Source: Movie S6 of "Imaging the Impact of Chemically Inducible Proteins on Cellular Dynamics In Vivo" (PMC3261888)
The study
The authors control the level of a chosen protein in human tumour cells growing in living, shell-less chick embryos, using a small molecule, Shield-1, and film the cells by intravital spinning disk confocal microscopy. A protein carrying the FKBP-DD tag is designed to be degraded by the proteasome unless Shield-1 is bound.

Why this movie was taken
It follows a micrometastatic colony of MDA-MB-231-luc-D3H2LN human breast cancer cells in the embryo's chorioallantoic membrane, after intravenous Shield-1 (estimated final 0.5 µM). Green is E-cadherin fused to zsGreen and the DD tag (Ecad-zsG-DD); tdTomato, shown orange-yellow, marks the tumour cell cytoplasm. Left panel: green alone; right panel: green plus tdTomato. One frame every 15 min; printed clock 00:00 to 11:45 h. Scale bar 25 µm. The caption says maximum intensity projections, but the matching figure is described as single Z-plane slices, so which is shown is unsure. The exact delay between injection and 00:00 is not stated.

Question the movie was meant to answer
Do the amount and location of the green E-cadherin signal, and the shape and arrangement of the tumour cells, change over time after Shield-1, and if so when?

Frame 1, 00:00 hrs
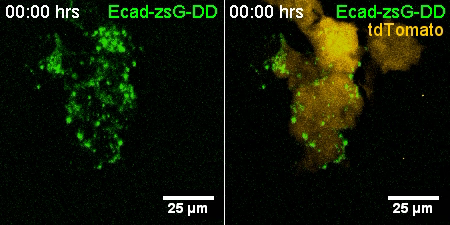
These human breast cancer cells form a small colony in the chorioallantoic membrane, the embryo's vascular respiratory membrane, so Shield-1 injected into the blood should reach them through nearby capillaries. From other work, MDA-MB-231 cells are mesenchymal and have largely silenced their own E-cadherin, a calcium-dependent receptor that binds E-cadherin on neighbouring cells and couples to actin through catenins. Here the cells make an E-cadherin fusion whose DD tag should condemn it to degradation until Shield-1 binds, so the experiment asks whether spared protein accumulates, reaches cell contacts and tightens the colony.

At 00:00 the cells already hold some fusion protein, mostly as scattered puncta with a fainter haze, and no continuous line of E-cadherin marks the borders between them. The puncta are probably vesicles of the secretory, endosomal or lysosomal pathways, though clusters of tetrameric zsGreen are possible. The protein may reflect incomplete degradation or early rescue, since the delay after injection is unknown. tdTomato shows an irregular, closely packed mass with uneven cytoplasmic brightness and one cell body lying largely apart. At the opposite flank, E-cadherin-rich material tapers beyond the strongest tdTomato, perhaps a thin protrusion. The colony therefore begins crowded, but without visible E-cadherin junctions.

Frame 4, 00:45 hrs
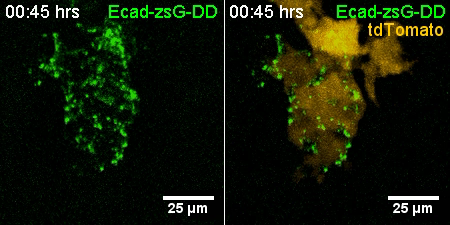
The tumour cells are remodelling their edges faster than they are building E-cadherin junctions. The cell lying apart was compact at 00:00; by 00:45 it is angular, with pointed extensions and a thin tdTomato-filled bridge toward its brightest neighbour. Actin-driven protrusion probably shapes these edges, as in other mesenchymal cells. This cell shows almost no fusion protein, so its reach probably does not depend on it. The tapering process beside it was already faintly present and dimmed at 00:30, so some of its apparent growth may be movement through the focal plane.

In the main mass, Ecad-zsG-DD remains punctate, with no clear rise in total signal. The puncta look finer and more numerous at 00:45, and the haze on the flank opposite the separate cell has resolved into spots, by vesicle trafficking or a focus change. One cluster between two cell bodies has become more prominent since 00:15, possibly early contact clustering or vesicles near the border, but not a continuous junction.

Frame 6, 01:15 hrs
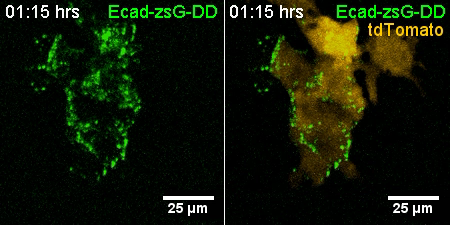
Ecad-zsG-DD is now found mostly at the edges of the tumour cells, while its total amount is only about a tenth above its level over the first hour. Puncta scattered across the mass at 00:45 have thinned from parts of its interior by 01:15 and line up as beaded rows along both flanks. The clearest row follows the outer edge of the cell opposite the separate one, where a short streak was already present at 00:45. Delivery to the plasma membrane and clustering there, perhaps as Shield-1 spares the protein, would produce this. A change of focal plane could also turn a spotted cell surface into an outline, and the patchier tdTomato interior keeps that possible.

These rows mostly border apparently free surfaces, so they are not yet evidence of E-cadherin binding between cells. The small gain in protein signal lies mainly at the colony's end, where the cells are creeping outward by several micrometres. Spots beyond the tdTomato edge may sit on thin protrusions or shed membrane. The separate cell still lacks obvious fusion protein and keeps reshaping its processes: the tapering one lengthens slightly by 01:00, then shortens, while finer ones project from its far side.

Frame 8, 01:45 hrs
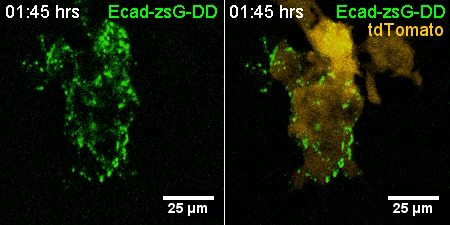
Ecad-zsG-DD is beginning to gather where tumour cells appear to meet, though still in patches. The cluster between cell bodies at 01:15 becomes an oblique row by 01:30 and a few short, thicker patches by 01:45, roughly following the boundary between the main mass and the cells above it. Clustering of E-cadherin at young contacts would produce this, but vesicles beside the membrane remain possible, and nothing here shows binding.

Total fusion signal is now about a fifth above its starting level while tdTomato stays level, so the protein is probably starting to accumulate. Most of the gain lies at the colony's end, where it has doubled; cells spreading into that part of the section explain much, though not clearly all, of it.

The outer rows persist, but puncta reappear inside the mass by 01:45, so the earlier edge enrichment was not a steady shift; trafficking or a focus change could explain it. In the brightest cell the fusion protein changes from a hazy patch to coarse spots. The flank cell with the E-cadherin streak becomes rounder. The separate cell, still lacking obvious fusion protein, exchanges fine processes for a blunt one, and its tapering process becomes blunter at the tip, probably through continuing actin remodelling.

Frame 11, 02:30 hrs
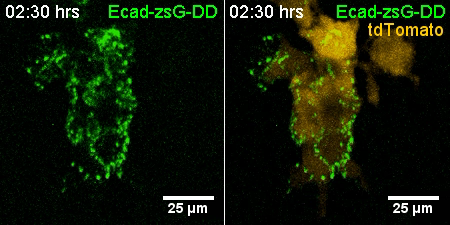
Ecad-zsG-DD now outlines one tumour cell at the end of the colony far from the brightest cell. Its beaded flank rows were already present at 01:45; spots cross its border with the main mass by 02:15, and by 02:30 they form a nearly complete but broken ring. Parts of this ring lie within the tdTomato mass, so they may mark cell contacts rather than free surface. E-cadherin delivered to the membrane and clustering there would explain this, although a changed optical section through the cell could too. The patches at the upper boundary persist without joining.

Total fusion signal has climbed to about 30% above its starting level with tdTomato unchanged. Around the end cell it keeps rising although tdTomato there has stopped increasing, so spreading alone no longer explains the gain; slower degradation would.

In the brightest cell, coarse spots give way by 02:00 to a compact, curved patch that persists, probably a Golgi or endosomal pool. The cells still behave as mesenchymal cells: a thin process, faint at 02:00, extends from the ringed end by 02:30. The separate cell rounds up while its tapering process dims, through retraction or loss of focus.

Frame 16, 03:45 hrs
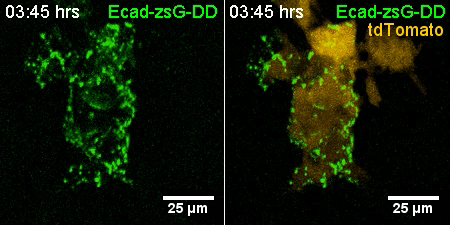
The tumour cells are concentrating Ecad-zsG-DD at their borders, but the contact lines remain unstable. Around the end cell, the broken ring tightens into nearly continuous segments by 02:45-03:00, and a beaded row crosses between it and the central mass. By 03:45 both have loosened into spots and short patches. E-cadherin clusters probably form and disperse as the membranes move, although cell tilt or focus could also break the lines.

The central mass loses many interior puncta, while beads persist along its upper boundary and thicken along one flank. A faint curved haze remains inside, perhaps an ER or Golgi pool. In the brightest cell, the compact patch breaks up after 03:15 as spots appear at its outer edge, consistent with delivery to the surface but not proof of it. Total signal is now about 40% above its starting level: the flank and brightest cells have begun to gain alongside the end cell, while the central mass has not, so accumulation differs between cells.

Protrusion continues: the end cell's thin process fades by 03:30, while the separate cell, still without obvious fusion protein, becomes angular again, extends a fine process and keeps its slender bridges to the colony.

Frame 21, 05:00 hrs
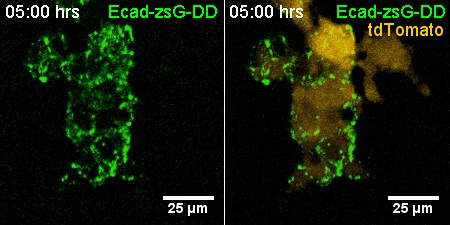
The tumour cells are drawing Ecad-zsG-DD into more continuous borders, especially where the end cell meets the central mass. A short streak inside the mass at 04:00 is followed by a row across this boundary at 04:30; by 05:00 the row is beaded but still there, continuing into a broken outline around the end cell. Its persistence over several frames favours clustering at a contact over chance alignment of vesicles, though binding is not shown. Meanwhile the curved haze in the central mass fades, perhaps as an internal pool disperses or leaves focus. The brightest cell gains spots and an edge streak. Total fusion signal has reached about one and a half times its starting level with tdTomato level, so protein is accumulating in the imaged cells as well as moving, except in the central mass.

Near the mass's outer flank, a rounded tdTomato-free space becomes distinct by 04:45, bordered by E-cadherin: perhaps a gap between cells, or a vacuole.

The separate cell, still without obvious fusion protein, extends a process by 04:15 that keeps its swollen tip, while its thicker process becomes continuous with the cell body by 05:00. Protrusion continues beside border assembly.

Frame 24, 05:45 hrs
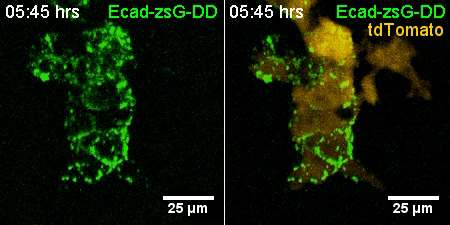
The tumour cells now sharpen selected E-cadherin borders into longer lines, most clearly around the end cell. Its boundary with the central mass is still mostly beads at 05:15, but by 05:45 it is nearly continuous and joins an oblique line and the thick flank row to form an angular outline. Because tdTomato lies on both sides of the first two lines, E-cadherin clustering at contacts, probably held by actin, is the likeliest cause, though binding is still not shown. Tissue beyond the oblique line may be a further cell; a thin tdTomato-filled process reaches about 25 µm from the end by 05:15 and thickens by 05:45, so protrusion continues.

The central mass's haze returns by 05:30 as an oval with a brighter rim, so its earlier fading was probably not lasting dispersal; perinuclear ER is plausible. Coarse clumps enlarge near the persistent tdTomato-free space. Total fusion signal is now about 60% above its starting level, and around the end cell it is four times its starting value where tdTomato has only doubled: more protein, not only sharper packing, feeds these lines.

The flank cell's open arc collapses towards its base. The separate cell's bridges thin or leave focus by 05:45, while it still lacks obvious fusion protein.

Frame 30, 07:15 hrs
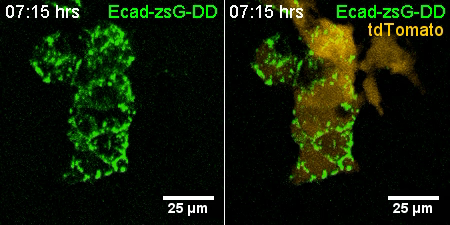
The tumour cells at the colony's end are pulling in a protrusion while E-cadherin borders persist around them. The tdTomato-filled process shortens from about 25 µm to a blunt stump of about 10 µm between 06:00 and 06:45 and is nearly absorbed by 07:15, when E-cadherin forms a small loop near its base. Actomyosin contraction, perhaps helped by adhesion to neighbours, could draw it back; the steady shortening favours retraction over focus loss.

The neighbouring E-cadherin outline rounds into a ring by 06:30, then breaks into beads and short lines without disappearing. By 07:15 similar broken outlines divide more of the central mass. Beside it, a tdTomato-poor area loses many of its covering spots and gains a beaded rim, perhaps a dim cell or a gap. The flank cell becomes fuller, with a short E-cadherin streak on its colony-facing side. Total fusion signal reaches nearly 1.8 times its starting level by 07:15 while tdTomato stays within about a tenth of its own, and the central mass has joined the rise since about 06:45. Accumulation, probably through slower degradation, therefore accompanies the spread of borders.

The separate cell's bridge is clear again at 06:00, so its thinning was temporary. Still without obvious fusion protein, this cell keeps reshaping its processes.

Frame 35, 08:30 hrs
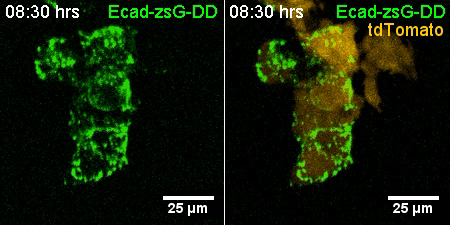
The central tumour cell gathers Ecad-zsG-DD along its outer flank: separate beads at 07:30 thicken and join by 08:00-08:15 into a nearly continuous band by 08:30. Delivery plus lateral clustering at the membrane, probably anchored by actin, would do this, but the band faces apparently free surface, so it need not be a junction. The cell's smoother, fainter oval rim now encloses a distinctly brighter tdTomato area, so the earlier perinuclear ER reading is uncertain; it could be a nuclear rim or the boundary of a rounded cell. The neighbouring tdTomato-free space largely closes or leaves focus by 08:00.

At the colony's end, contacts rearrange. The oblique border breaks up after 07:45, while a straighter line forms across the boundary with the central mass by 08:30. The retracted stump disappears, consistent with completed retraction, and the end becomes blunter.

The brightest cell concentrates fusion protein toward its outer edge. The separate cell, still without obvious fusion protein, broadens, and its detached-looking process rejoins its body. Total fusion signal has stopped climbing and holds near its 07:15 level, so synthesis and loss may now be near balance and the changes in this interval are mainly redistribution.

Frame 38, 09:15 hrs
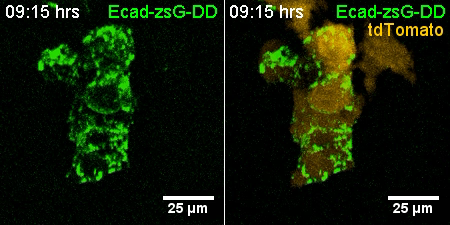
The tumour cells are redistributing Ecad-zsG-DD between borders rather than simply lengthening them. The central cell's outer-flank band, intact at 08:45, splits by 09:00 into two clumps, so this free-surface cluster was short-lived. Meanwhile the hazy spots between the central and brightest cells condense into an oblique row by 09:15 as the brightest cell rounds up and gains a beaded outline. Clustering at their contact is plausible, though tilt or focus could contribute.

At the colony's end, the straight border thickens, then fragments into patches by 09:15, while another broken row separates a small compartment from a rounder terminal body. Contacts are probably being remodelled as these cells shift. Total fusion signal stays level.

The flank cell gathers its scattered puncta into one dense mass on one side, leaving the other sparse; this could be a recycling or lysosomal pool, or a surface cap.

The separate cell, still without obvious fusion protein, shortens its thick process to a short stub that stays joined to the body by 09:15, probably by retraction, although focus loss remains possible.

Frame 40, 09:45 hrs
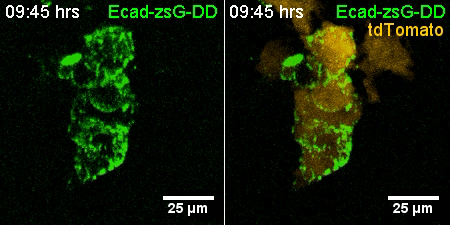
The flank cell polarises its Ecad-zsG-DD toward the colony. At 09:15 the dense mass lay amid patches across the cell; it compacts by 09:30 and becomes a solid bar about 10 µm long on the colony-facing side by 09:45, leaving the rest of the tdTomato-filled body almost bare. Surface capping by actin flow or clustering at a new contact could do this within half an hour. The facing position makes the recycling or lysosomal pool suggested earlier less likely, but does not exclude it. This cell's displayed fusion signal halves at the same time, while its tdTomato falls by only about a fifth. Some protein may therefore have been removed or left the imaged plane, although the bar is too bright in the display to show all it holds. The neighbouring tdTomato-poor area gains a fuller beaded rim, so the bar may border a dim cell or a gap.

At the colony's end, flank beads thicken and join into a nearly continuous band that curves onto the end margin, while the internal cross-border loosens into fine spots. This favours free edges over contacts for now. The row between the central and brightest cells persists.

The separate cell, still without obvious fusion protein, re-extends its stub into a slender process with a blunt tip, so protrusion continues.

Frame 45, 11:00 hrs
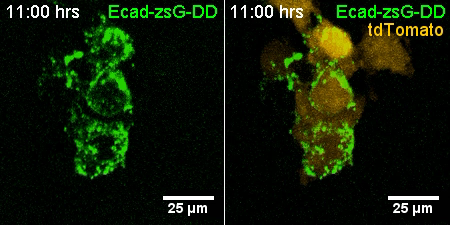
The central tumour cell now wraps itself in a nearly complete Ecad-zsG-DD border. The beaded row facing the brightest cell draws into lines by 11:00 and joins the oval rim, making a teardrop outline thickest on its outer shoulder. This continuity, around brighter tdTomato, favours the edge of a rounded cell over the nuclear rim or perinuclear ER suggested earlier. Clustering at contacts with neighbours, braced by cortical actin, is likely, though binding is not shown.

The flank cell's bar bends at 10:15 and lengthens into an L by 10:45. By 11:00 the lower limb has pulled away as a separate clump while a shorter bar persists beside the tdTomato-poor area, and small spots return across the body. The bar has thus held its place for more than an hour, so it is a fairly stable cluster, perhaps spread or pulled apart as the border beside it moves. The cell's total fusion signal stays at about half its 09:15 level.

The brightest cell becomes more compact and gathers E-cadherin on its outer side, while the end cell's band loosens into beads and its pointed tip shortens. The separate cell, still without obvious fusion protein, loses its slender process by 10:30 except for a faint remnant and gains a broader tdTomato bridge to the colony, so its attachment probably does not depend on its own fusion protein.

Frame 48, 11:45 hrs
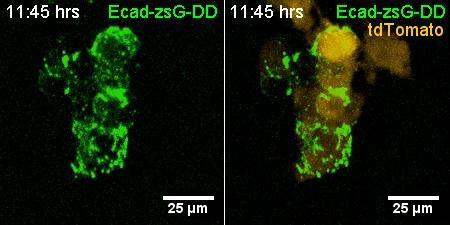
The central tumour cell abruptly reorganises after completing its border. Ecad-zsG-DD sharpens into an almost closed teardrop about 20 µm wide by 11:30, but by 11:45 a thick cap covers a rounded body only about 15 µm wide, with a speckled, tdTomato-filled region between it and the brightest cell. Division of a rounded cell could do this within 15 minutes: a faint darker band crosses its tdTomato at 11:15-11:30, where a chromosome plate could exclude the dye. The band is weak, no furrow is visible, and contraction or tilt into another optical section is equally possible.

The brightest cell becomes rounder and shifts its E-cadherin to a cap on its outer pole, probably by cortical flow. The end cell's borders join into lines by 11:30, then partly fragment. The flank cell's bar persists to 11:15 before splitting into two clumps, and faint spots now outline a tdTomato-free round area beside it, perhaps a bleb or a dim neighbour. The separate cell, still without obvious fusion protein, regrows a short stub.

Over the movie, E-cadherin borders become more continuous, most clearly from about 05:00, yet remain unstable. Total fusion signal ends about 1.6 times its starting level, with most of the gain made by 07:15 while tdTomato stayed nearly level. Accumulation is what Shield-1 should cause, but without an untreated comparison here it cannot be assigned to Shield-1.

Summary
These breast cancer cells make an E-cadherin fusion that should be degraded unless Shield-1 binds its DD tag. Spared protein would be expected to reach the membrane, bind E-cadherin on neighbours and couple to actin. At 00:00 the colony already holds fusion protein, mostly as scattered puncta, probably vesicles or clusters. By 01:15-01:45 many puncta line the cell edges in broken rows, and total signal begins to climb, first at the colony's end, then in the flank and brightest cells, and last, from about 06:45, in the central mass. A nearly complete ring surrounds the end cell at 02:30, loosens by 03:45, and gives way by 05:00-05:45 to longer lines across apparent contacts. Borders spread through the mass by 07:15, when total signal levels off, but keep fragmenting, as at 09:15, and re-forming. By 11:00-11:45 the central and brightest cells are rounder, with outlines or thick caps of E-cadherin. Meanwhile the cells keep protruding: the end's process reaches about 25 µm by 05:15 and is nearly absorbed by 07:15, and the separate cell repeatedly reshapes its processes. Adhesion and cortical contraction probably act together, but neither was measured.

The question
Amount rises. Total fusion signal grows steadily from about 01:15 to nearly 1.8 times its starting level at 07:15, holds until about 09:00, and ends near 1.6 times. tdTomato stays within about a tenth of its starting level to 09:30, ending slightly lower, and background and the separate cell stay dark, so a change of display is unlikely; cells spreading into the imaged section explain part of the early gain at the colony's end. Location changes clearly: puncta (00:00) become edge rows (01:45), border lines (05:45), then patches and partial outlines or caps (09:15, 11:45). Separate patches fall from about 40 early to about 25 after 05:00, although brighter signal and focus changes also help them merge. Shape changes modestly: the colony's end becomes blunter after about 07:15 and some cells round up, while the overall column of cells was already crowded at 00:00. Lasting, uniform junctions do not form.

This movie alone cannot show that Shield-1 caused these changes, because it has no pre-injection frames, untreated colony or known injection delay. The study's other movies support it: at 0.2 µM a colony keeps only a few puncta and long protrusions, at 1.0 µM the signal rises further and thick contact plaques form, and after Shield-1 depletion this colony grows ragged protrusions again. Each follows one colony, and display settings may differ. In other work, E-cadherin expressed in this cell line gathers at contacts and gives epithelium-like clusters without fully reversing the mesenchymal state (PMC2656544).

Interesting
1. E-cadherin also clusters on apparently free surfaces, notably the central cell's flank band (08:30) and the brightest cell's outer cap (11:45). Cortical flow may gather unbound E-cadherin, or unlabelled host cells may lie there. I am fairly sure of the clustering, unsure of the cause. Test with full z-stacks, host-cell labels, actin imaging and an adhesion-dead mutant.

2. A rounded, tdTomato-bright body rimmed by E-cadherin sits within the central mass (09:15), is about 20 µm wide at 11:30 and about 15 µm and capped by 11:45. It could be a rounding or dividing cell, a nucleus, or one cell entering another; in other work, E-cadherin expression is sufficient to induce such entosis in this cell line (PMC4648412). A faint dark band at 11:15-11:30 hints at division, but the sequel starting at 12:00 shows a single oval body rather than two clear daughters. Confidence is low. Test with membrane and chromosome markers in 3D and ROCK inhibition.

3. The separate cell never shows obvious fusion protein, yet stays bridged to the colony. The study's movie of zsGreen-DD alone at 0.5 µM likewise has one cell turning on while a neighbour stays dark, so uneven expression or degradation is likely, and attachment may not need the fusion. The difference is clear, its cause unknown. Test with single-cell transcript and protein measurements, proteasome inhibition and mixed colonies.

